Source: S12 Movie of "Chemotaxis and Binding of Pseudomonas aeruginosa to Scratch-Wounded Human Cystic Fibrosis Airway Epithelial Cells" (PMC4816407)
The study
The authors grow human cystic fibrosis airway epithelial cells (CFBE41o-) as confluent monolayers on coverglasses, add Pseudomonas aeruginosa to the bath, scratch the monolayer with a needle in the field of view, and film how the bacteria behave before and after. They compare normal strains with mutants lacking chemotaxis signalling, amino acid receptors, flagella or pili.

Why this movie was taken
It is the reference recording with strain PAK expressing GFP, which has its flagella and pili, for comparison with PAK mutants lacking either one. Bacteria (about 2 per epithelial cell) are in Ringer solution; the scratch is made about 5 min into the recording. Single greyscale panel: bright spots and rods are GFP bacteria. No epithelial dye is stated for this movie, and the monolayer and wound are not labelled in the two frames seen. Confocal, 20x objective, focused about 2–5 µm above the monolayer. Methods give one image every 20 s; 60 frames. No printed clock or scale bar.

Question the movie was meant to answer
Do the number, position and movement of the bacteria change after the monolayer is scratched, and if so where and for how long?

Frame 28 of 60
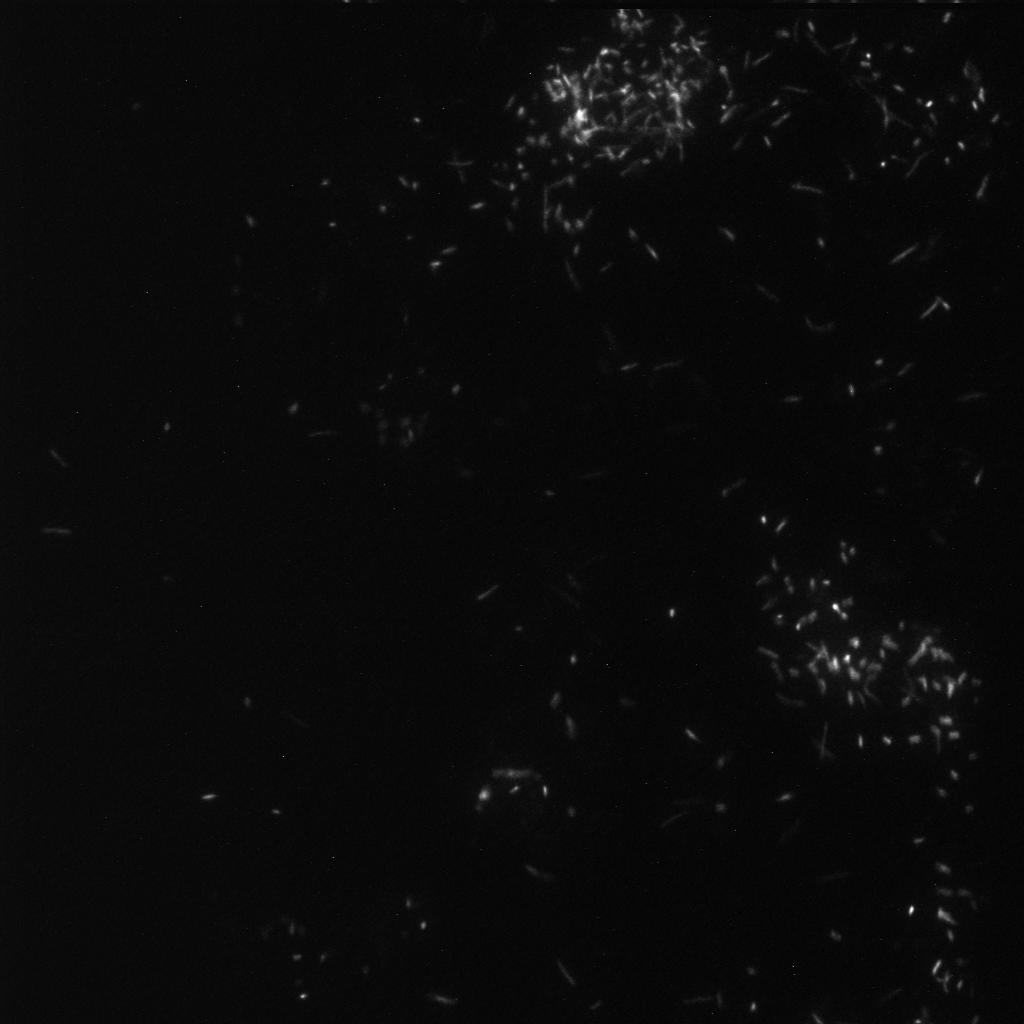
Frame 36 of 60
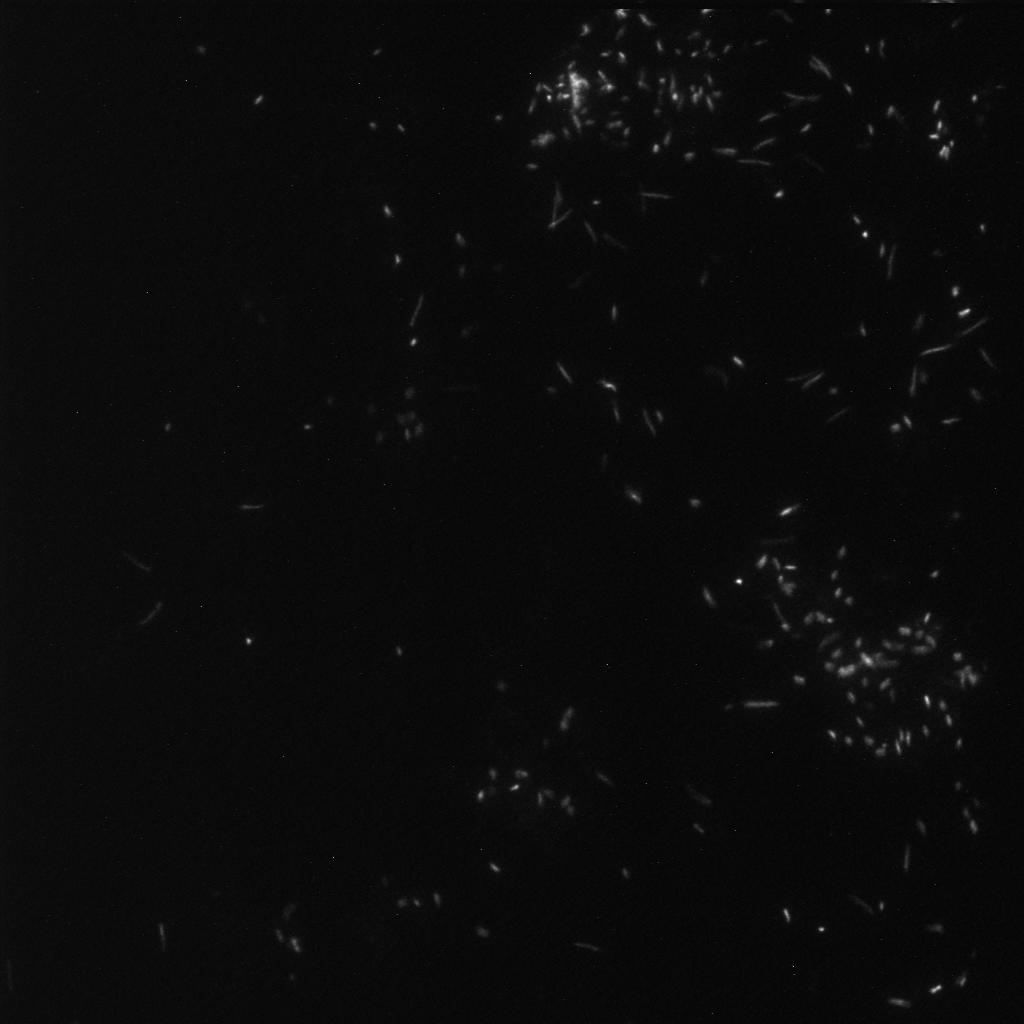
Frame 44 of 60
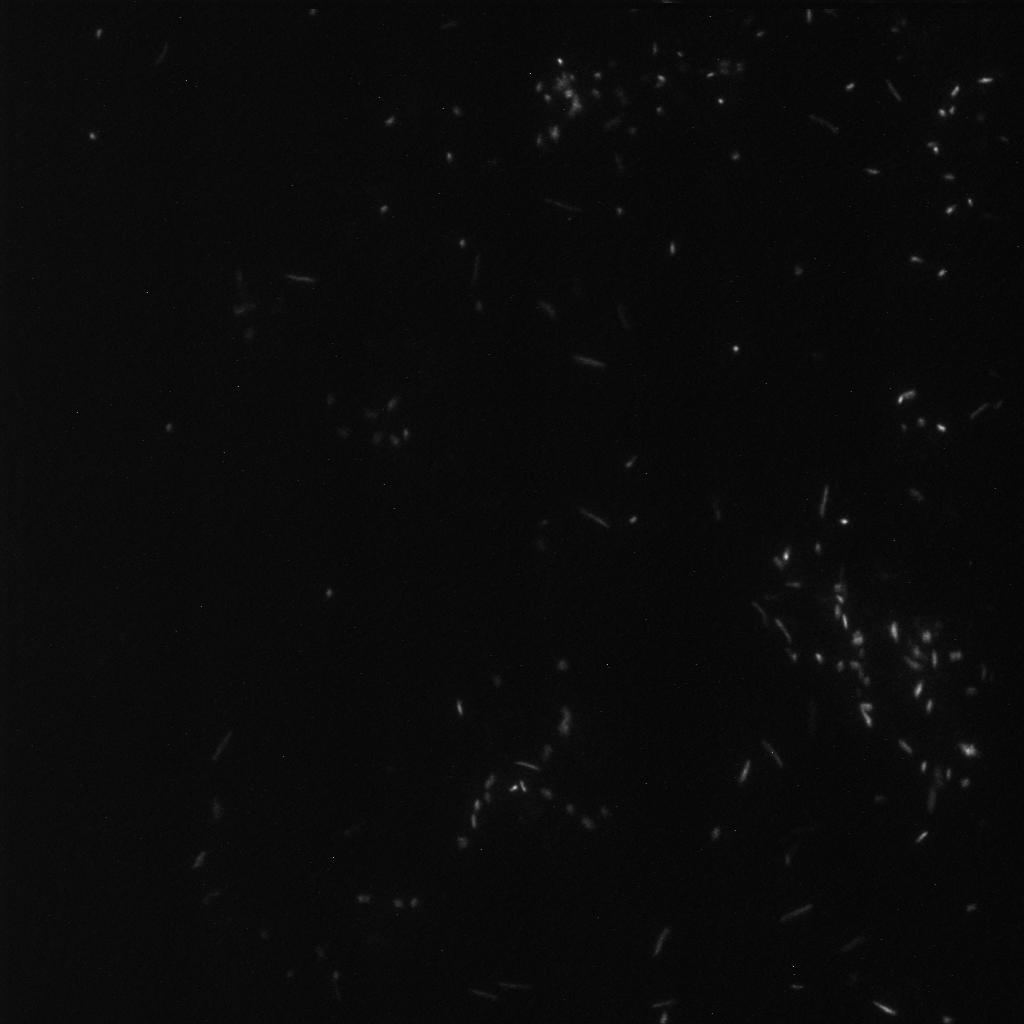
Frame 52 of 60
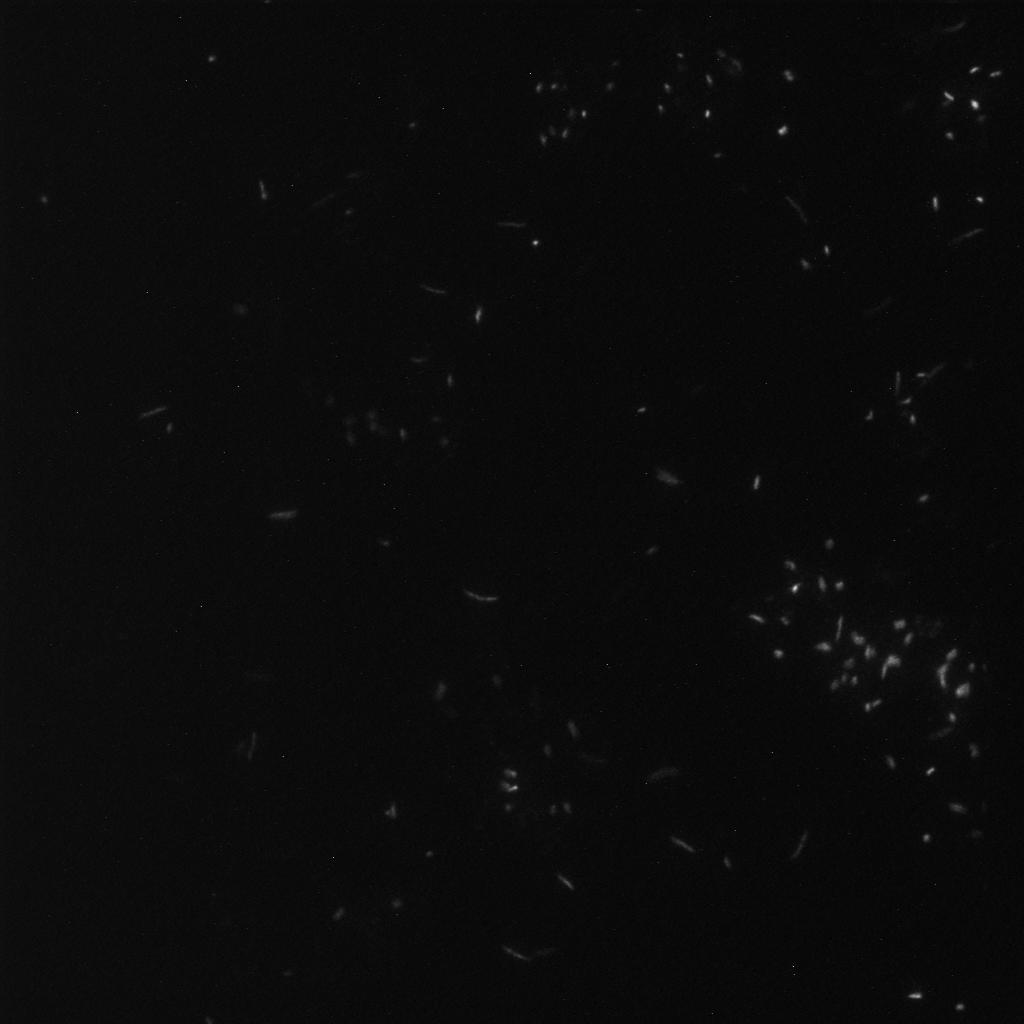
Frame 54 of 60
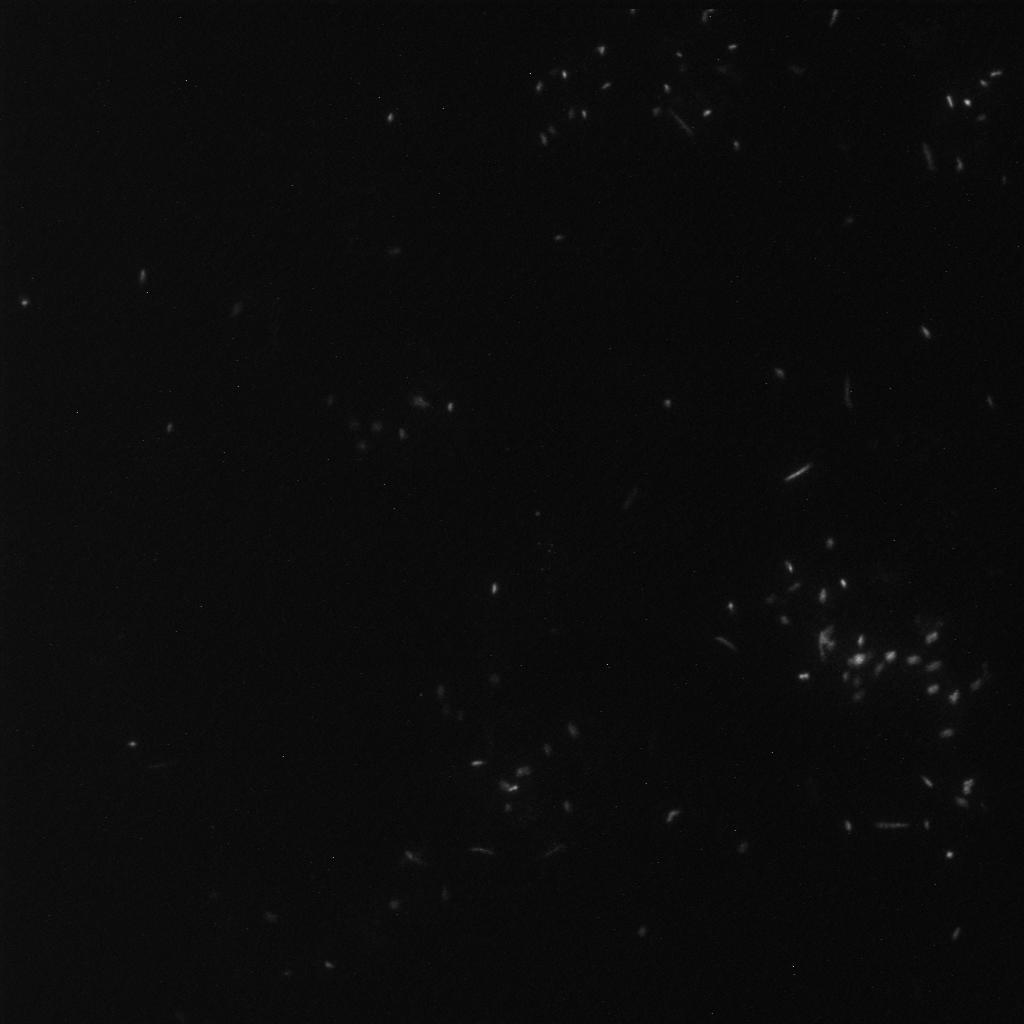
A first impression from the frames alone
A tight knot of bacteria forms, dissolves and re-forms at nearly the same point for about 700 s. Seen: a bright, merged knot of short cells lies at nearly the same place in the second patch in frames 22, 26, 29, 33–34, 36, 51, 54–55 and 58. In between (for example frames 38, 44 and 60) the same bacteria are spread out. The knot is several bacterial lengths to one side of the mottled body that appeared at frame 15, so the mottled body may not be the main source; this weakens the summary's first idea. Established: swimmers with chemotaxis crowd around a local attractant maximum. Inference: a small fixed source may leak intermittently, for example through repeated membrane failure and resealing or bleb rupture. Alternatively the leak is steady, and crowding fluctuates because the bacteria deplete the attractant and disperse. Random encounters among 30–40 cells in a small area must also be excluded.

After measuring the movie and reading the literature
Bacteria keep crowding at one wound spot
After one cell layer was scratched, bacteria stayed denser at one fixed spot for about 13 minutes (above the local median in 20 of 20 held-out images), but the apparent dissolving and re-forming of a knot there is no larger than chance variation in how many bacteria each image catches.

The first reader saw a tight knot of bacteria form, disperse and re-form at one point beside a scratch wound and proposed an intermittent leak. The tests came out against the rhythm and for the place.

The rhythm first. Touching cells merge, so I measured background-subtracted fluorescence in units of isolated cells, whose median stays flat. Fluctuation about the trend matches independent catches of cells with the measured brightness spread; 0 of 12 combinations of radius and trend window exceed it. Seven of the ten named frames lie above trend, but so do 13 of 30 others, and several named frames rank below 20th of 40. The test would usually have seen +/-50% pulses, but often missed +/-30% ones, so weak or sub-20 s pulsing stays open.

The place is real. A peak found from frames 21-40 is above the patch median in 20 of 20 later frames. It lies 72 px, about 17 um, from the mottled body, and outnumbers it in 13 of 20 early and 18 of 20 late frames. The reader was right to doubt the mottled body as centre. Still, the highest single peak is elsewhere in 21 of 40 frames.

They are not shown to be the same bacteria. About a fifth of positions are re-occupied in the next image, twice the density-matched baseline. Mostly the cells exchange or shift, while a minority hold. Removing held positions shifts the early peak by about 50 px but not the late one, so holding may contribute early.

Other movies: group hot spots also stay put in S14 (no pili), S4 and S1, and none forms in S13 (no flagella). They are not identical: S4's clump grows slowly with autocorrelation 0.62 and S14's shrinks. In S1 the strongest crowd sits 9-11 px beside dye-marked dead cells, but weaker ones lie 4-6 px away.

The paper shows this patch in Fig 7A, unoutlined, and plots only the top one. It reports transient gathering with residual immobilised bacteria, explained by amino acid equilibration. H. pylori gathers similarly at gastric micro-lesions.

What is seen: one steady spot in one movie, holding about 10 cell-equivalents late while top-patch discs hold 4 and 2. What is untested: whether leakage or adhesion keeps it. Deciding needs a leak dye, tracking and faster imaging. This is an ordinary hot spot, mildly interesting for its persistence.

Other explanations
1. Intermittent leak (resealing, bleb rupture). For: bright merged frames. Against: 0 of 12 test settings show excess variance. Only weak or fast pulses remain. 5%.
2. Depletion-and-dispersal cycles. Same evidence against. 4%.
3. Short-lived or pili-based holding at an exposed patch as the main force. For: re-occupation about twice baseline; position (641,856) occupied in 20 of 40 frames; early peak shifts when held positions are removed. Against: about four fifths of positions change per frame; S14, without pili, also has a fixed hot spot. 35%; compatible with the steady hot spot, which is about where and when, not what holds them.
4. Uniform random encounters in the patch. Rejected: 20 of 20 held-out frames and clustering 0.50 versus null maximum 0.275.
5. Mottled body as the centre. Disfavoured: 72 px away, and the knot exceeds it in 18 of 20 late frames; a weaker crowd does gather there.
6. Rescaling or bleaching. Rescaling is real but cannot move a peak; isolated-cell mass is flat.

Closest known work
Nearest: PMC4816407 (opened; source). Same: local gathering at the wound and residual bacteria, including off PI-positive cells; Fig 7A shows this patch. Left as new: only the measured position, turnover and persistence of one patch it did not plot. PMC4102597 (opened, passages): H. pylori gathers at microscopic gastric lesions within 5 min, dependent on cheY and motB; same kind, different organism; no within-spot fluctuation in passages read. PMC3320588 (not opened): pili binding to airway epithelium. PMC11493405 (not opened): degradation-dispersal cycles at polysaccharide hotspots, a different mechanism. Six searches found no report of pulsing at a single wound point.

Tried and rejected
Uniform random placement (rejected). Count-based dispersion (misleading through merging; replaced by mass). Static-density null (partly circular; replaced by held-out frames). Moving-only density map (biased in crowds; early peak moves, reported as weakening). S14's secondary 'spots' and S13's 'spots' are single fixed specks (about 1-4 cell-equivalents, persistence 0.76-0.99), not groups. S9 not measured. Earlier late-phase figures of 12-13 and 2 cells were in unscaled units; corrected here to 10.3, 4.1 and 1.9. Not runnable: leak dye or calcium reporter, faster imaging, single-cell tracking.

